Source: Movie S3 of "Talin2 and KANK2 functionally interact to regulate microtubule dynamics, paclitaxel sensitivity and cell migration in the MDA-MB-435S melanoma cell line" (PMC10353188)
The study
The authors use MDA-MB-435S cells, a human melanoma line, to ask how proteins of integrin αVβ5 focal adhesions (talin1, talin2) and of nearby microtubule-stabilizing complexes (KANK1, KANK2) relate to microtubule behaviour, sensitivity to the drug paclitaxel and cell migration. They lower single proteins with siRNA.

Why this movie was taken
It is the control for the knockdown movies. The cells stably express EB3-Dendra2 (green), a fluorescent protein that binds the growing tips of microtubules, and were transfected with control siRNA. They were grown on uncoated glass and given no drug. Single panel, live confocal imaging, 63× oil objective with 3.5× zoom. According to the methods, cells were filmed 48 h after transfection, one image every 13 s for 5 min; the file has about 24 distinct frames, which fits. No clock is visible in the supplied frames. Scale bar 8 µm.

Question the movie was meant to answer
In control cells, how does the EB3 signal move over time, in which directions and how fast?

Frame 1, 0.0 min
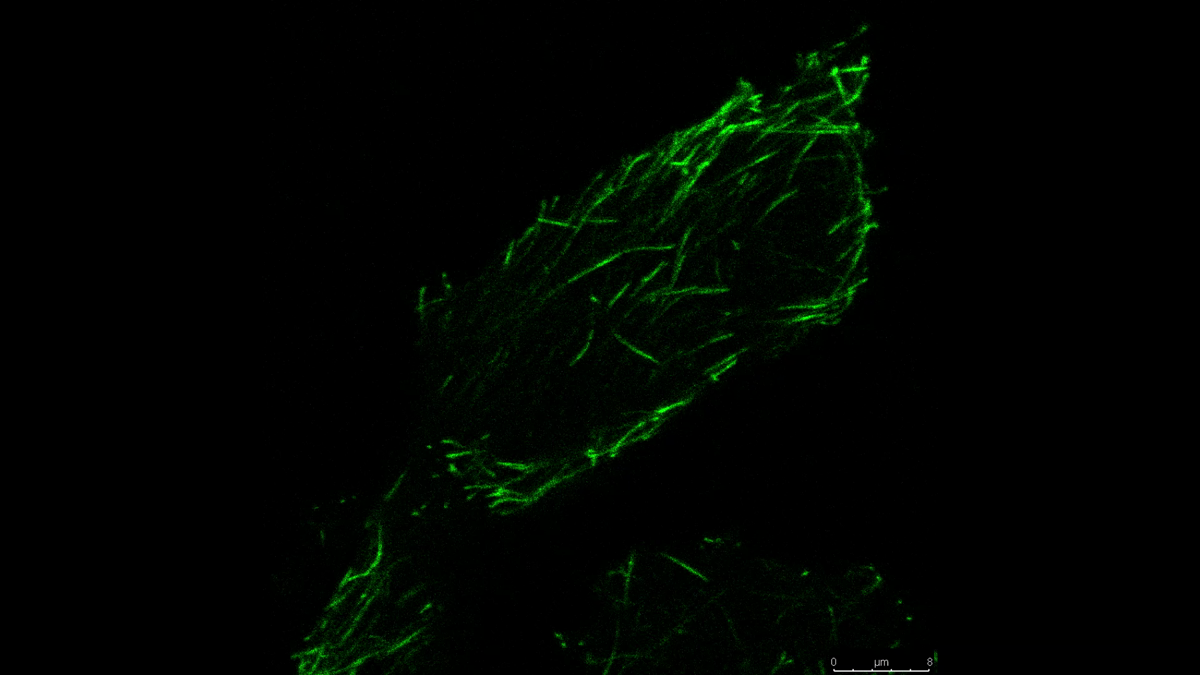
Microtubules in these melanoma cells grow mainly at their plus ends, where tubulin joins as GTP-tubulin. EB3 recognises the young lattice just behind the tip and falls off as that lattice matures, so each EB3-Dendra2 streak marks a growing end, and a microtubule that pauses or shrinks loses it. In other cells, KANK proteins link talin at focal adhesions to cortical complexes that capture and stabilise plus ends near the adhesion rim. The knockdowns will test that link; this control cell, with its adhesion proteins intact and no paclitaxel, sets the baseline.

The central, elongated cell is polymerising many microtubules at once. Streaks lie throughout its interior, mostly along its long axis, and crowd at both ends and along the margins, where several bend to follow the edge. Parts of two neighbours also carry streaks. Many streaks are several micrometres long, more than the one or two typical of EB comets, probably from fast growth, slow EB3 release or high expression; fainter lines behind some suggest weak binding to older lattice. Some streaks fade toward one end, hinting at outward growth, but a single frame cannot establish direction or speed. Adhesions are unlabelled, so capture there cannot be seen directly.

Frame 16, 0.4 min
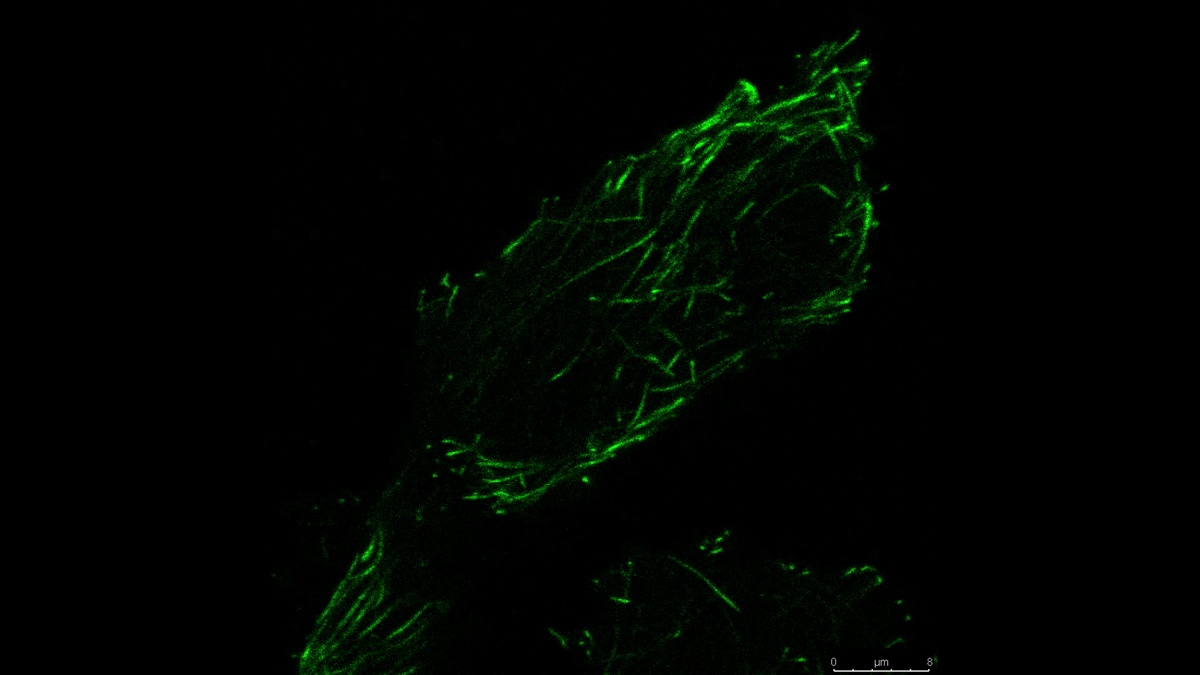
The control microtubules are growing, and their direction can now be read. In the cell below the main one, a single plus end advances about 1.8 µm in each 13 s step, roughly 8 µm/min. Another, skirting the dark oval that is probably the nucleus, bends as it grows at a similar average speed. A third, in mid-cell, heads toward the opposite end at nearer 5 µm/min. Growth therefore runs both ways along the cell, with rates differing between microtubules.

The first of these keeps EB3 along about 7 µm, nearly a minute's growth at this rate, with its rear still labelled after 26 s. Slow release or lattice binding, perhaps from high expression, thus explains the long streaks better than fast growth.

Fresh streaks appear in mid-cell and near the lower margin, while both ends stay crowded although the cell outline barely moves. Plus ends probably pause or are replaced there, but crowding and 13 s sampling prevent reliable matching, and adhesion capture remains untested.

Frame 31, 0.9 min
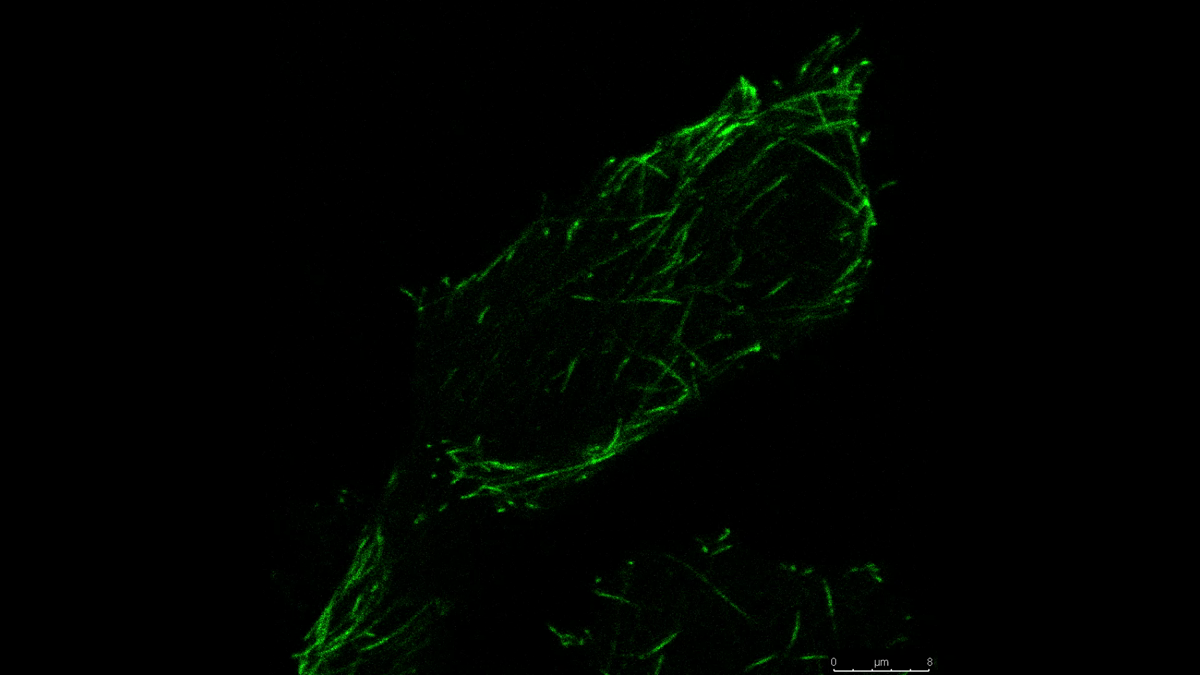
The microtubules are switching between growth and pausing, and EB3 follows. In the neighbouring cell below, the end that had gained about 1.8 µm per step adds only about 1 µm and then a few tenths, while its long EB3 streak dims. It is probably pausing as its young lattice matures, although leaving the focal plane could contribute. The microtubule skirting the probable nucleus advances nearly 2 µm, then about 0.5 µm as it reaches the cell margin, as expected if the cortex obstructs or captures it.

Elsewhere growth continues. A plus end beside the probable nucleus extends at about 8 µm/min toward the nearby broad end, while another, deeper in the cell, grows toward the lower margin at roughly 5 µm/min. New streaks lengthen in the lower neighbour, so other ends are starting growth or entering focus. On the main cell's lower margin, a bright EB3 spot stays put for 13 s. This may be a held tip, but successive arrivals would look alike.

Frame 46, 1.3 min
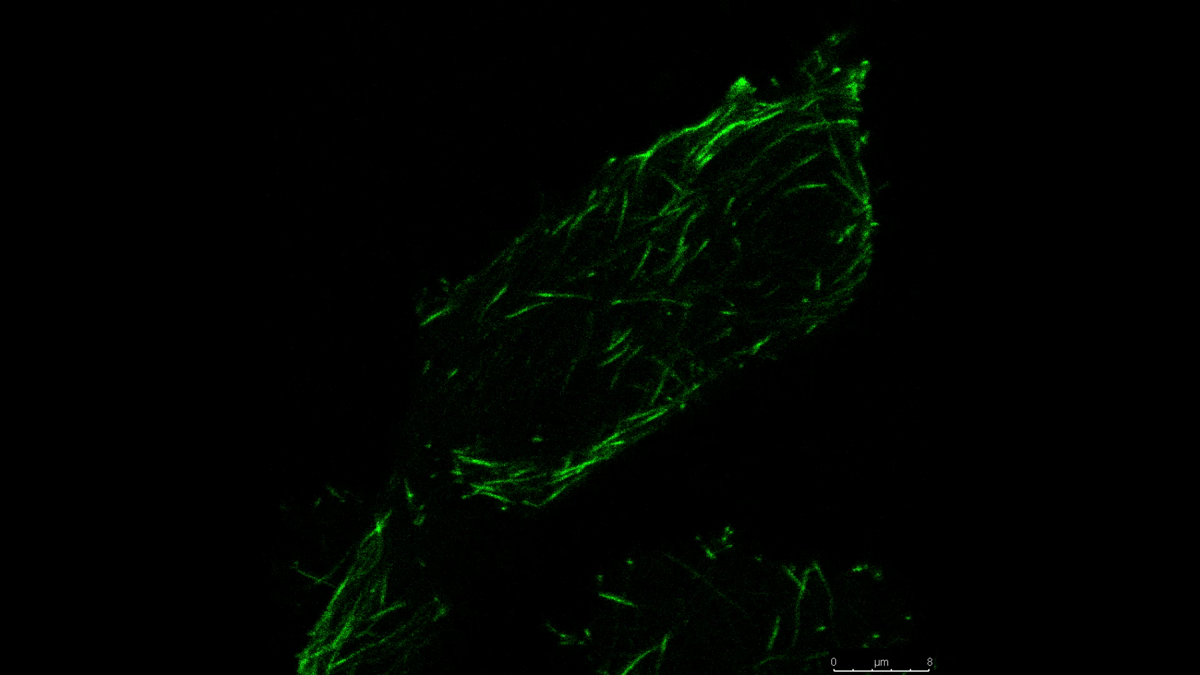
The control microtubules keep growing steadily in the open cytoplasm, while those meeting the cell edge slow down. Beside the probable nucleus, one plus end advances about 1.6 µm in each 13 s step, and a newly visible one beneath it matches that pace, so both grow at 7–8 µm/min toward the broad end. In mid-cell, plus ends still head the opposite way.

In the lower neighbour, a microtubule slows from about 1.2 to 0.5 µm per step at the margin, and a second, growing at roughly 9–10 µm/min, converges on the same spot. A shared capture site could explain this, but so could a pointed edge. The earlier paused microtubule there dims further, and a streak inside the main cell's broad end fades in place, consistent with EB3 leaving after growth stops.

The lower-margin EB3 spot stays put for one more step, but by now EB3 reaches about 1 µm beyond it along the margin. Either a held tip has resumed growing or another end has run past it, so any hold there is brief.

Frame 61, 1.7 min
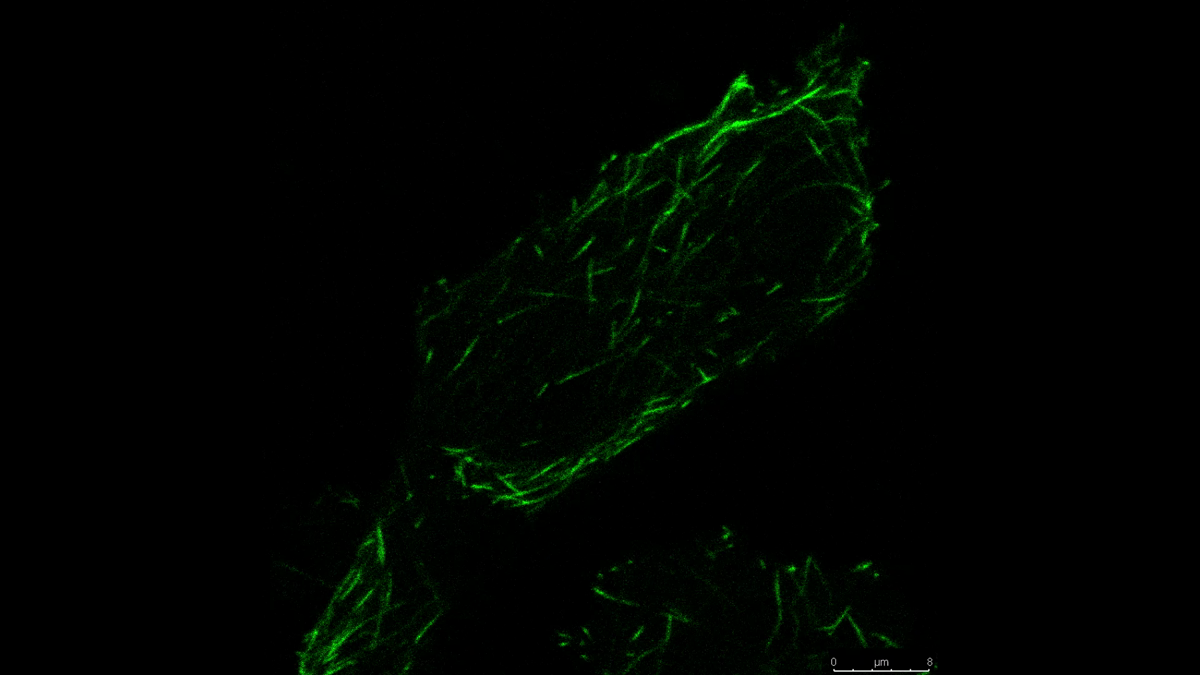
The control microtubules keep growing in both directions along the cell, and some now finish runs at the cortex. In mid-cell, one plus end grows about 3.5–4 µm toward the narrow end in 26 s, while another nearer that end grows toward the broad one, so plus ends do not share a single direction. The microtubule arching over the probable nucleus advances about 2 µm, then less, as it reaches the broad-end margin where other EB3 streaks converge. Its EB3 also dims, consistent with growth ending there, though tilting out of focus could contribute.

The clearest sustained growth is in the lower neighbour, where a plus end gains nearly 2 µm in both steps (about 9 µm/min). Its rear stays labelled, so the EB3 streak lengthens to roughly 6 µm, further supporting slow EB3 release or lattice binding. Along the upper margin, overlapping microtubules probably share a track toward the broad-end corner, but their tips cannot be matched individually.

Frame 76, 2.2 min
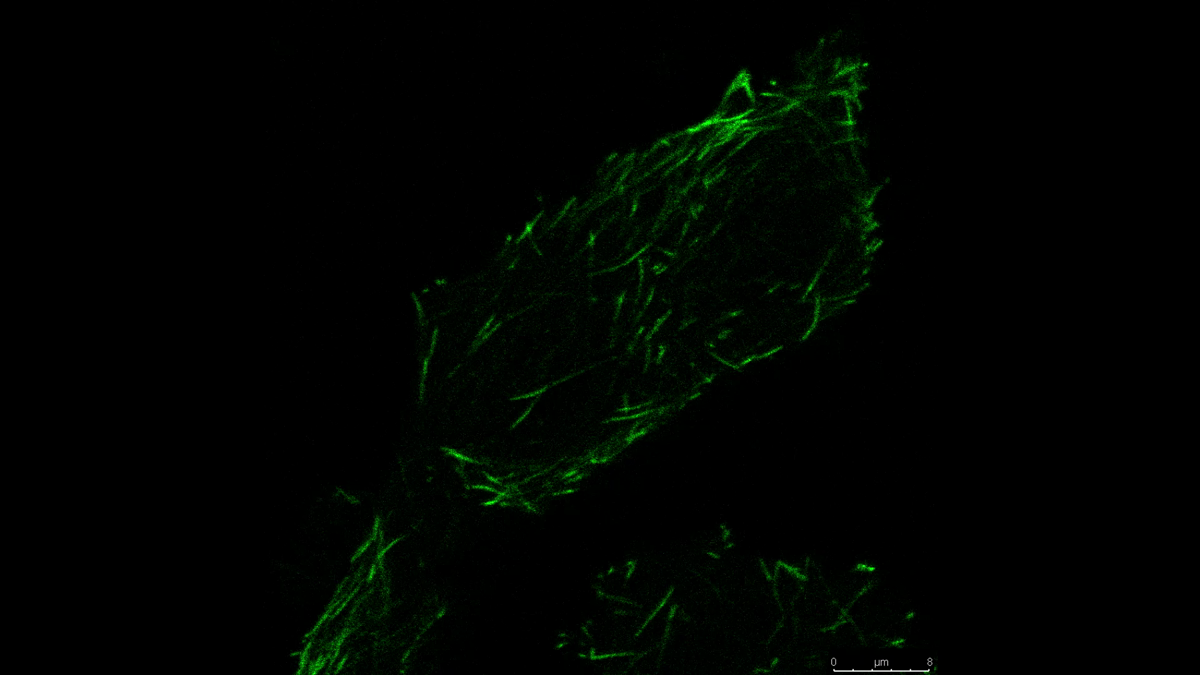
The control microtubules keep turning over: EB3 leaves those whose runs end at the cortex while others grow at steady rates. EB3 disappears almost entirely from the microtubule arching over the probable nucleus, supporting growth arrest or shrinkage there, although loss of focus remains possible. Along the broad-end edge, short EB3 streaks persist, so tips are still held there or replaced by new arrivals.

In mid-cell, two plus ends grow toward the narrow end at about 9–10 and 7–8 µm/min, and their paths cross. Beside the probable nucleus, a plus end instead grows toward the lower margin at roughly 8 µm/min, slowing slightly, while another near that margin gains under 1 µm in the last step.

In the lower neighbour, a short streak lengthens to about 5 µm as its tip advances at 9–10 µm/min. Its rear hardly moves, again favouring slow EB3 release or lattice binding. The lower-margin spot has gone, and a new streak grows along the margin past its former site without stopping, so that site does not catch every tip.

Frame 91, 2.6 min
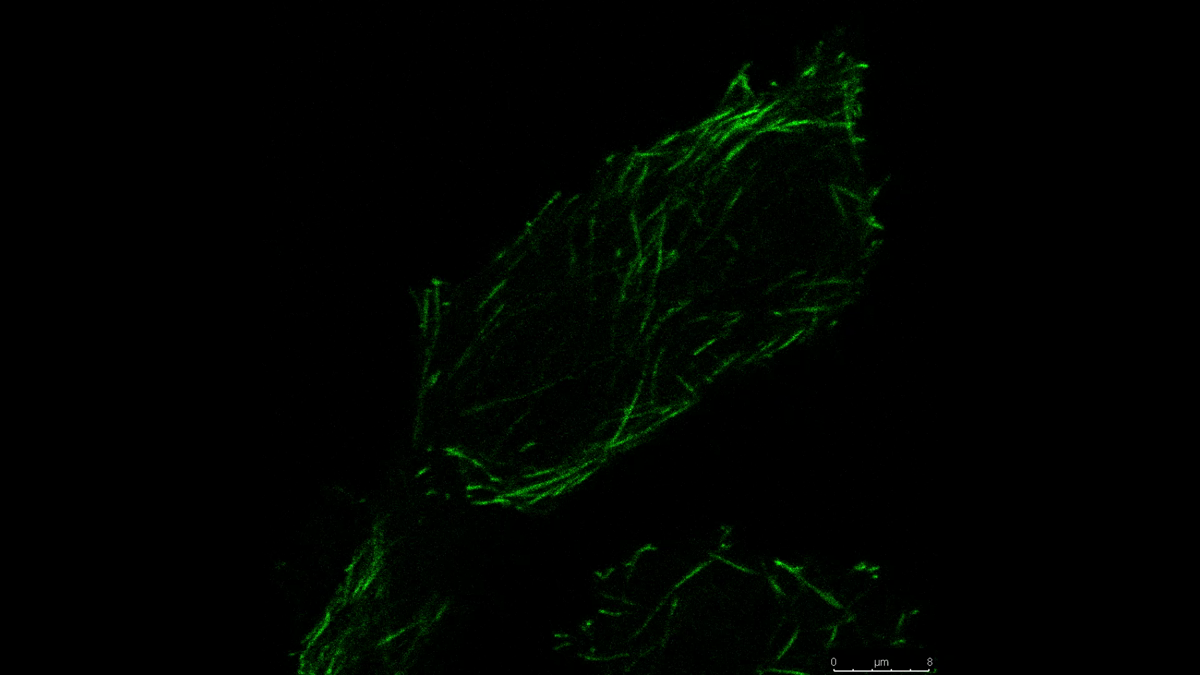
The control microtubules keep growing fast until they meet the cortex, where they slow and lose EB3. Of the two plus ends that crossed in mid-cell, one continues toward the narrow end at about 10 µm/min while dimming, so its fading probably reflects tilting out of focus. The other slows to about 1 µm in the first step, then nearly fades out, more like a pause. Along the upper margin, a plus end gains about 1.6 µm, then 0.5 µm, while the one that had slowed at the lower margin stops and dims. Near the narrow end, another grows at 8–10 µm/min into a corner where an EB3 spot already sat, so several tips may end there.

In the lower neighbour, two plus ends grow in different directions at roughly 8–11 µm/min. One keeps faint EB3 along about 9 µm, further supporting slow release or lattice binding. Along the main cell's lower margin, streaks now form longer, nearly parallel tracks, but individual tips cannot be matched.

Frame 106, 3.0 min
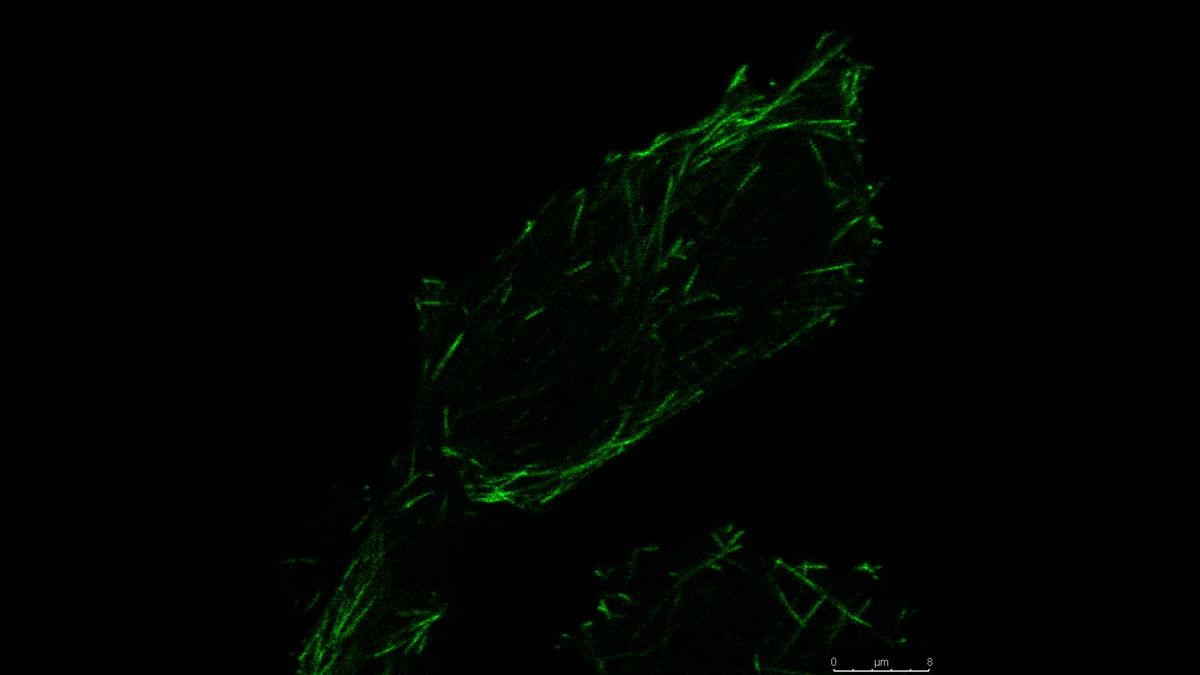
The control microtubules grow at much the same pace as before, and several plus ends now head inward from the cell edge. Near the main cell's narrow end, a plus end gains almost 2 µm in each step (8–9 µm/min) back into the cell. Its EB3 rear barely moves, so the streak reaches over 4 µm. In the lower neighbour, another grows away from the margin at 6–8 µm/min, with EB3 still along about 9 µm. These could be shortened microtubules regrowing or new ones entering focus; no regrowth is seen directly.

Outward runs still slow at the edge. The narrow-end microtubule beside the adjoining cell gains about 2 µm, then 0.6 µm, while one in the lower neighbour gains about 1.9 µm, then 1 µm, into a point where EB3 tips gather. At the narrow-end corner, long streaks fade and short ones replace them, supporting turnover rather than permanent holding. In the broad-end corner, one plus end still advances by about 2 µm, so approaching the periphery does not always stop growth at once.

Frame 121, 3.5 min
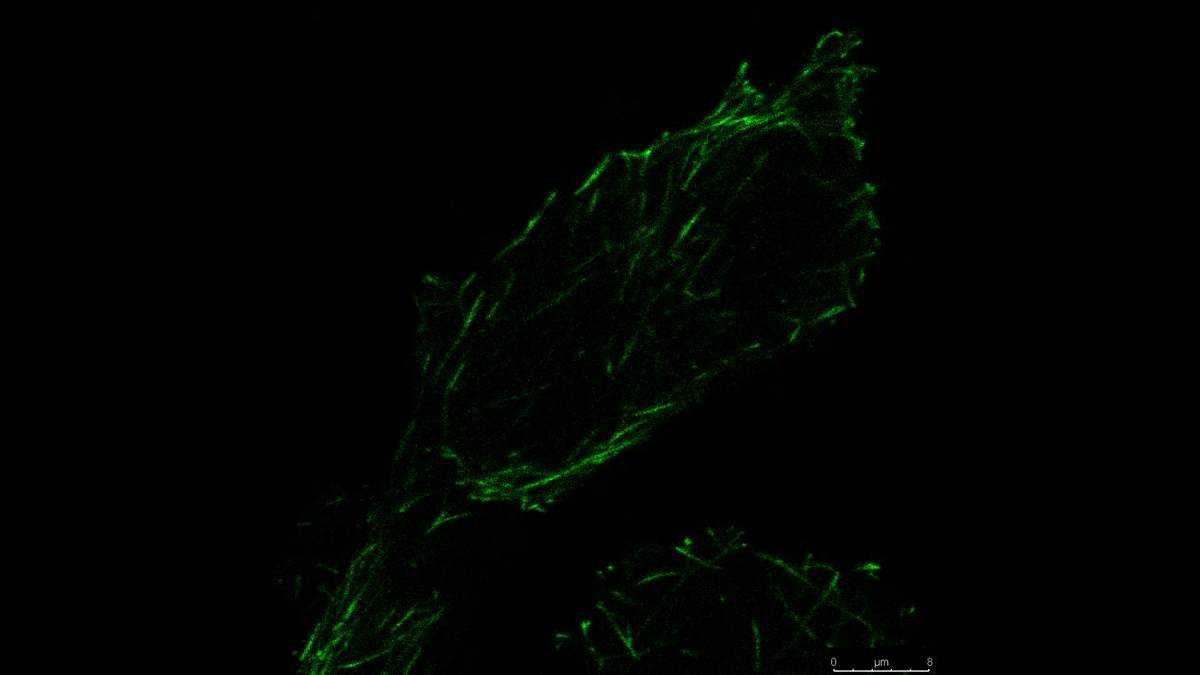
The control microtubules keep up their rhythm of steady growth inside the cell and slowing or EB3 loss at its edge. At the narrow end, the plus end heading inward gains about 2 µm in each 13 s step, and another behind it follows at 9–10 µm/min. EB3 now leaves the rear of the first as its tip advances, so the streak travels at a roughly constant 3.5–4 µm instead of lengthening, as expected if EB3 stays on each stretch of lattice for some 25 s. In mid-cell, one grows toward the broad end at 7–8 µm/min. In the lower neighbour, one leaves the margin at 8–10 µm/min, its streak reaching about 5 µm.

At the broad-end corner, a long straight microtubule advances about 1.3 µm, then loses most of its EB3. Next to it, a slower one curves round the tip, probably deflected by the cortex. On the lower margin, another gains about 1 µm, then stalls yet stays bright, so slowing can precede EB3 loss, although a second tip arriving within about 1 µm may add to the brightness.

The neighbour's microtubule with about 9 µm of EB3 gains under 1 µm per step and dims, but its tip is running under the scale-bar label, so a pause there cannot be established.

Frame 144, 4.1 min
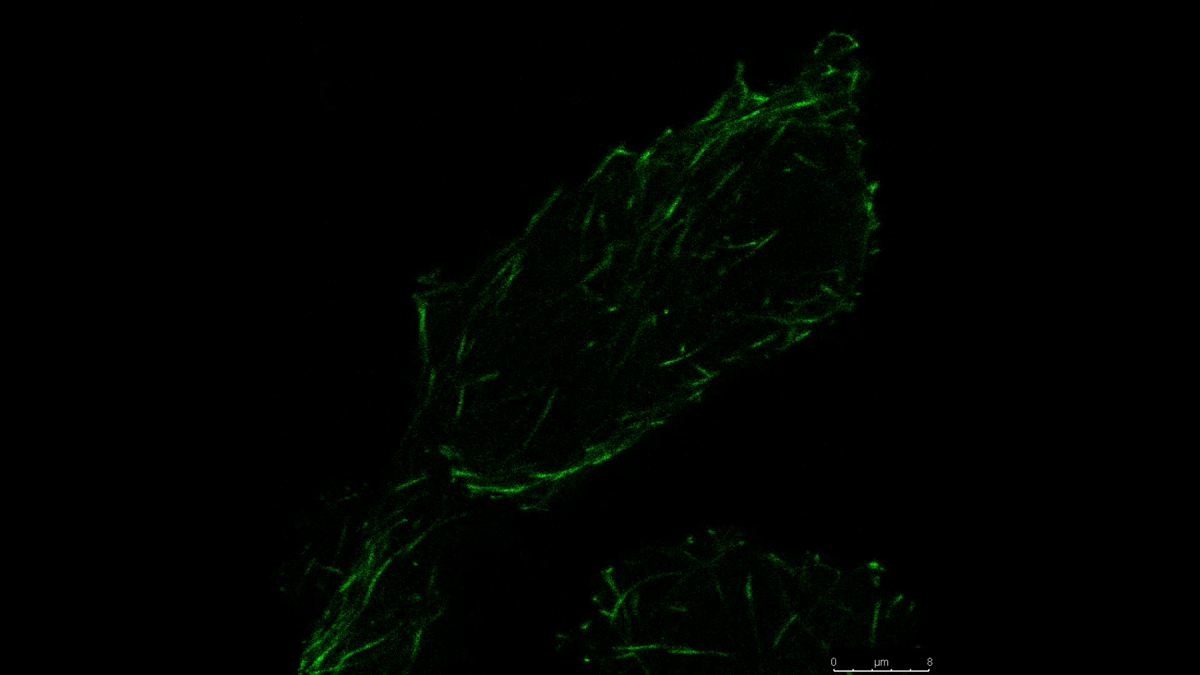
The control microtubules begin new growth runs in the interior while others lose EB3 at the cortex. Beside the probable nucleus, a short EB3 streak lengthens as its tip gains about 2 µm in each 13 s step (roughly 9 µm/min) into the dark area. A neighbouring one gains about 1.5 µm, then nearer 1 µm, converging on the same region, and both probably pass just under or over the nucleus. A third plus end grows toward the broad end at 6–9 µm/min. Another heads the opposite way, toward the lower margin, gaining about 2 µm and then 1 µm as it nears the edge.

At the broad end's lower margin, a bright streak dims and is gone within about 26 s, again fitting EB3 loss after growth ends. In the lower neighbour, two short streaks lying end to end grow the same way, one tip behind the other, each gaining about 2 µm per step. Together they make nearly 10 µm of almost continuous EB3, but this belongs to two microtubules sharing a track, perhaps guided by the same bundle. Another curves parallel to the margin, probably guided by the cortex.

